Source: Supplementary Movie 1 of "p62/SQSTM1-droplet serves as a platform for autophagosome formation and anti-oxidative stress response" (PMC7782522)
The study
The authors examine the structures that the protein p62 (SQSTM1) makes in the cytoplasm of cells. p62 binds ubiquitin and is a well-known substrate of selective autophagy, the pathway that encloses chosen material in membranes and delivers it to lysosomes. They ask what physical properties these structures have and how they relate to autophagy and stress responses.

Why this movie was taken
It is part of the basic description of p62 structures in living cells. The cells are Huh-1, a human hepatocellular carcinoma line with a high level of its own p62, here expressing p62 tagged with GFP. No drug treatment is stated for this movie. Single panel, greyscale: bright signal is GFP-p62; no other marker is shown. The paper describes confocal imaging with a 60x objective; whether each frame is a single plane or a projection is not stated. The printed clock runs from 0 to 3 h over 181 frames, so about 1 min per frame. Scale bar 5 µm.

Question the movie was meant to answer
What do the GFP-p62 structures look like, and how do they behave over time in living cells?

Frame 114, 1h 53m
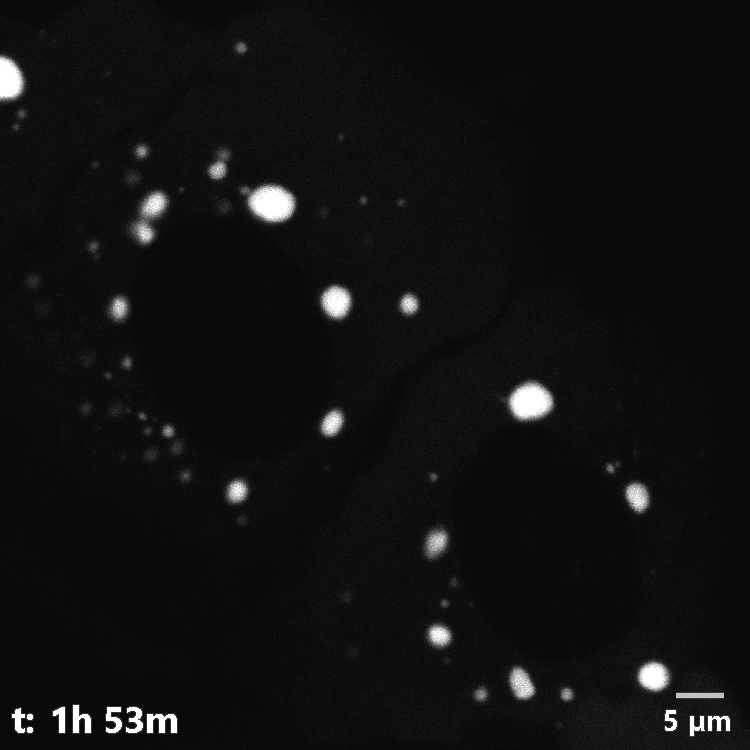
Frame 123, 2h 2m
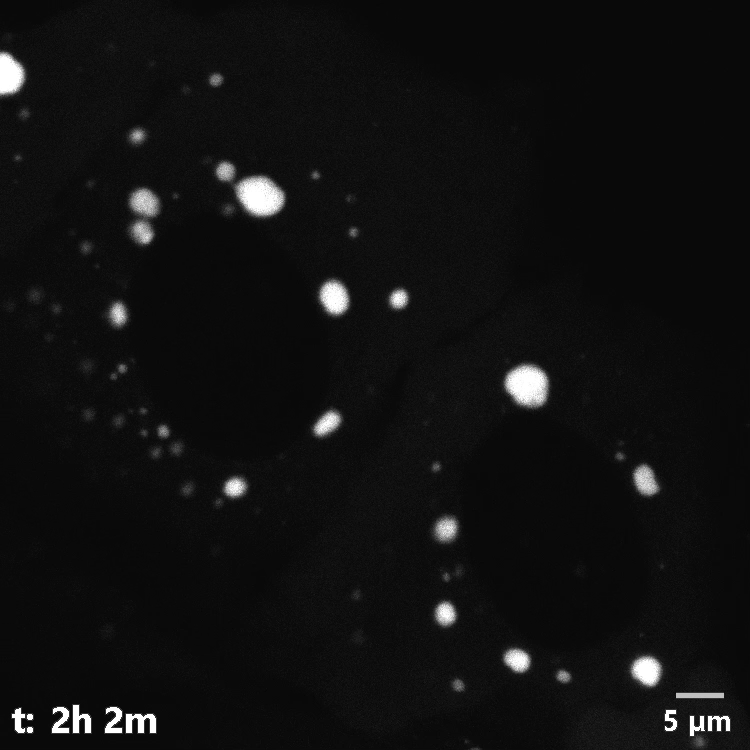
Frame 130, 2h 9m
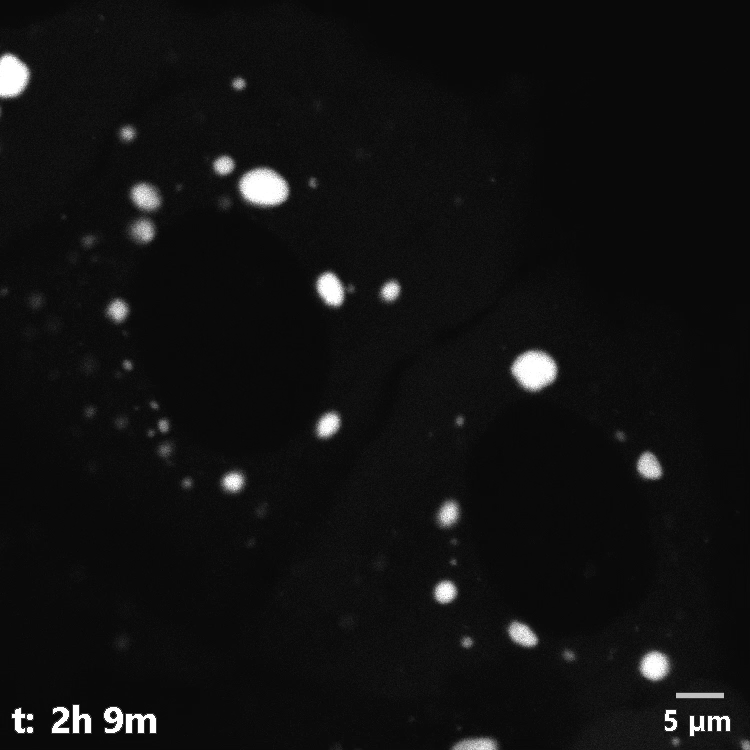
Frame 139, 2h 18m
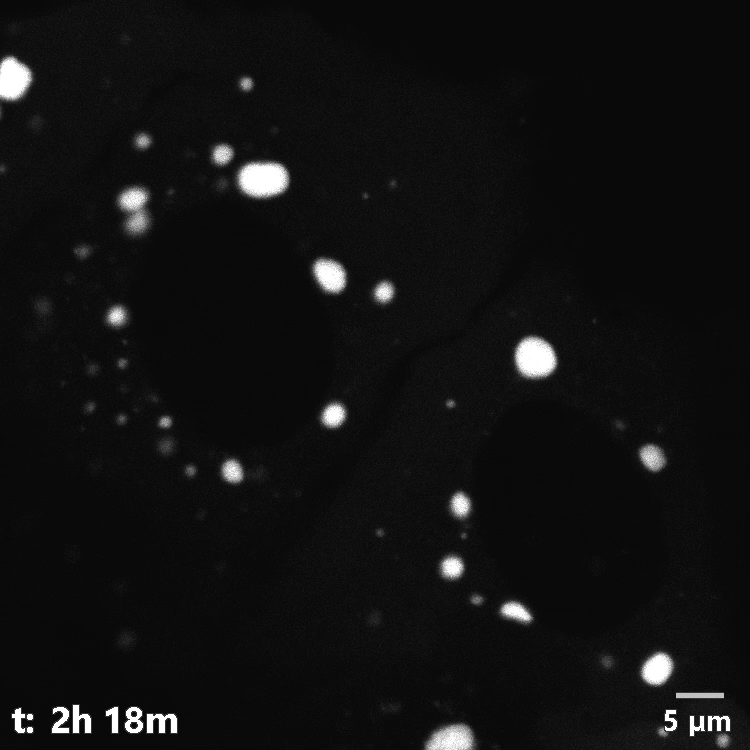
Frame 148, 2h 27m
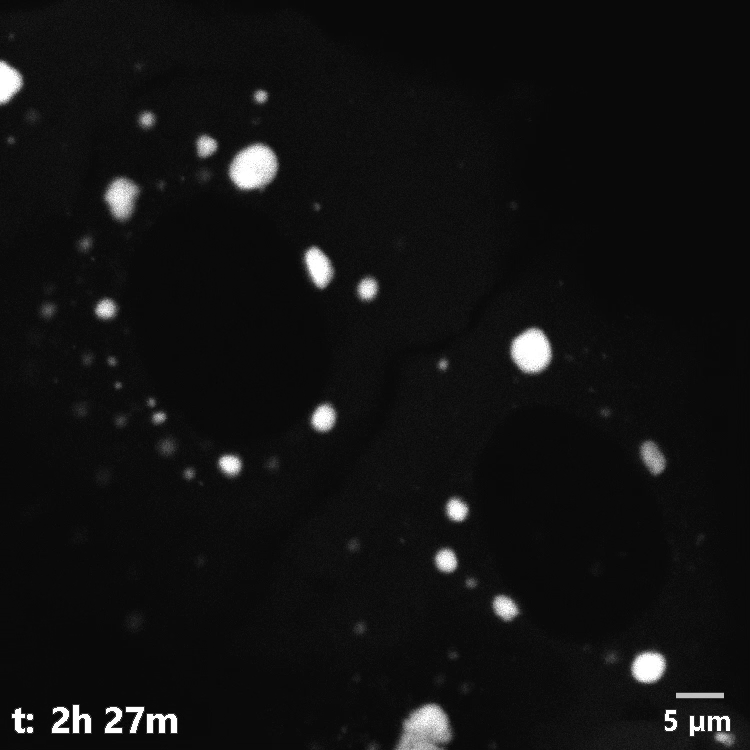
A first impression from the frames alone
A p62-poor pocket opens inside a large droplet and disappears within minutes. The frames show a dark spot about 0.7 µm across inside the body at 2h 3m-2h 4m, with a notch on one side of the outline. The spot is gone by 2h 6m and the body becomes smooth again. Established knowledge: liquid condensates can hold vacuoles, and p62 condensates can be wetted or entered by autophagic membranes. Inference: a vesicle or membrane finger entered and withdrew, or an internal aqueous vacuole burst through the surface. The accompanying notch favours a link to the outside. Refilling within about two minutes would require mobile p62 close to the pocket. This is the only such clear cavity in three hours, so it could be a rare event or a cavity that crossed the focal plane.

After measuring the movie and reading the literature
Brief dark pocket inside a p62 body
One large p62 body in a living cell showed a round dark pocket about 0.7 micrometres wide in two consecutive one-minute frames; why it vanished was not testable, because closing and turning out of the focal plane look the same here.

First, what could not be tested: with one channel, one frame per minute and no z-stack, neither the filling of the pocket nor the reason it vanished can be determined. Passage out of focus and true closure are not separable.

What is seen is one event: the largest p62 body of the lower cell shows a round dark pocket in frames 124 and 125 (2 h 3 min and 2 h 4 min), 0.74 then 0.66 µm wide. By closed-pit depth, these two frames (49.8, 61.6) stand clear of the other 2,359 body-frames, whose maximum is 16.9. It spans many pixels, travels with the body, and the other bodies show no focus change. Only a trace remains at frame 126. Against a simple 'hole': the body is saturated and the pocket still reads about 70% of its surround, so depth is unknown.

The link to the outside is suggested, not shown. In frame 124 a dim lobe runs from the pocket to a dent in the rim; in frame 125 the pocket is fully ringed.

Repeats are weak. Of four other movies opened, only S6 (mCherry-p62 in HeLa with HyD-LIR-Venus) has comparable pits, in two bodies: one faint and lasting, one brief and near the rim. Their depth overlaps that of ordinary dim patches in the main movie. S7 and S9 show none, but their Keap1-labelled bodies are smaller. S6 cannot exclude membrane as a cause, because the block was not verified there.

The FRAP movie (S3) helps with time scale in one body: a bleached hole of similar size loses its closed-pit contrast in about one minute, although an uneven core lasts some three minutes and quoted recovery is 9.2 min. The same bleached mark shifts within the body in about 20 s, which suggests rotation (inference). I therefore favour loss from the plane (about 0.5) over closure (about 0.35) and over a withdrawing vesicle or membrane (about 0.15). These weights are judgement.

The paper cites S1 for shape, movement and fusion only. Fig. 1c's hole is a bleach spot, Fig. 1b follows hexanediol, and Fig. 2 shows membranes round gels in arsenite-treated MEFs; I did not open Figs 3-8 or the supplementary figure images. Bursting vacuoles are known in DNA droplets and aqueous channels in golgin condensates. In the openly licensed papers searched I found no such pocket described for p62 bodies. What is new is one live sighting: a lead for fast z-stacks with a cytosolic dye and membrane markers, not a mechanism.

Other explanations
Estimates; categories overlap. (1) Detector or compression fault: about 0.01; two frames, many pixels, moves with body. (2) Surface groove or dimple in section: about 0.25; for, dim lobe, dent, irregular outline; against, round and ringed in f125. (3) Internal aqueous vacuole that burst: about 0.25; for, round shape, dim path to rim, known in DNA droplets; against, no growth seen, no jump of the body beyond normal drift. (4) Membrane or vesicle poking in: about 0.15; for, phagophores and ER wrap p62 gels by CLEM, core autophagy proteins occur inside p62 bodies; against, no direct evidence, no marker here. S6 pits occur with HyD-LIR-Venus present, but its block was not verified in that cell, HyD-LIR does not exclude LIR-independent membranes, and S6 pits may not be the same thing, so S6 does not rule this out. (5) Cytosol trapped between lobes or merging bodies: about 0.2; for, lobed outline at f115-117 and area rise 1,247 to 1,450 px from f114 to f124; against, no partner seen joining, and the area falls back to about 1,345 px by f127.

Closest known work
Nearest opened: PMC10275875 (passages): vacuoles grow and burst at the surface of DNA-nanostar droplets, and bubble formation is called a general property of liquid phases. Same: round dilute inclusion that vanishes; differs: in vitro, enzyme-driven, growth and bursting seen. PMC7589415 (opened, passages): GM130 condensates in cells hold aqueous channels without membranes by FIB-SEM; fixed, other protein. PMC10643672 (opened, passages): LC3, FIP200, WIPI2, ATG14 interspersed in p62 bodies; no cavity reported in those passages. PMC5939046, PMC8649403, PMC13270050, PMC10350833 (opened by keyword): p62 droplet properties; the cavity keywords found nothing relevant. PMC8468574 (hollow-shell tau droplets in live cells) and PMC6978347 (p62 filament ultrastructure): abstracts only. Left as new: one live sighting of a short-lived pocket in a p62 body.

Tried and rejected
Detector fault, duplicate frame and whole-field focus jump: rejected. First S9 scan hits near 180 were zeros of the printed clock; rerun max 1.9. First FRAP series mixed in label text; redone on the body alone. f17-27 pits in the upper-cell body (max 16.9) are shallow dim patches, not clear cavities. S6 pit depth depends on method: 24.7 in the first scan, about 6-11 at the frames listed when tracked. S6 green channel could not tell what fills the pits. My earlier claim that S6 shows LIR-dependent membrane is not needed is withdrawn as untested.

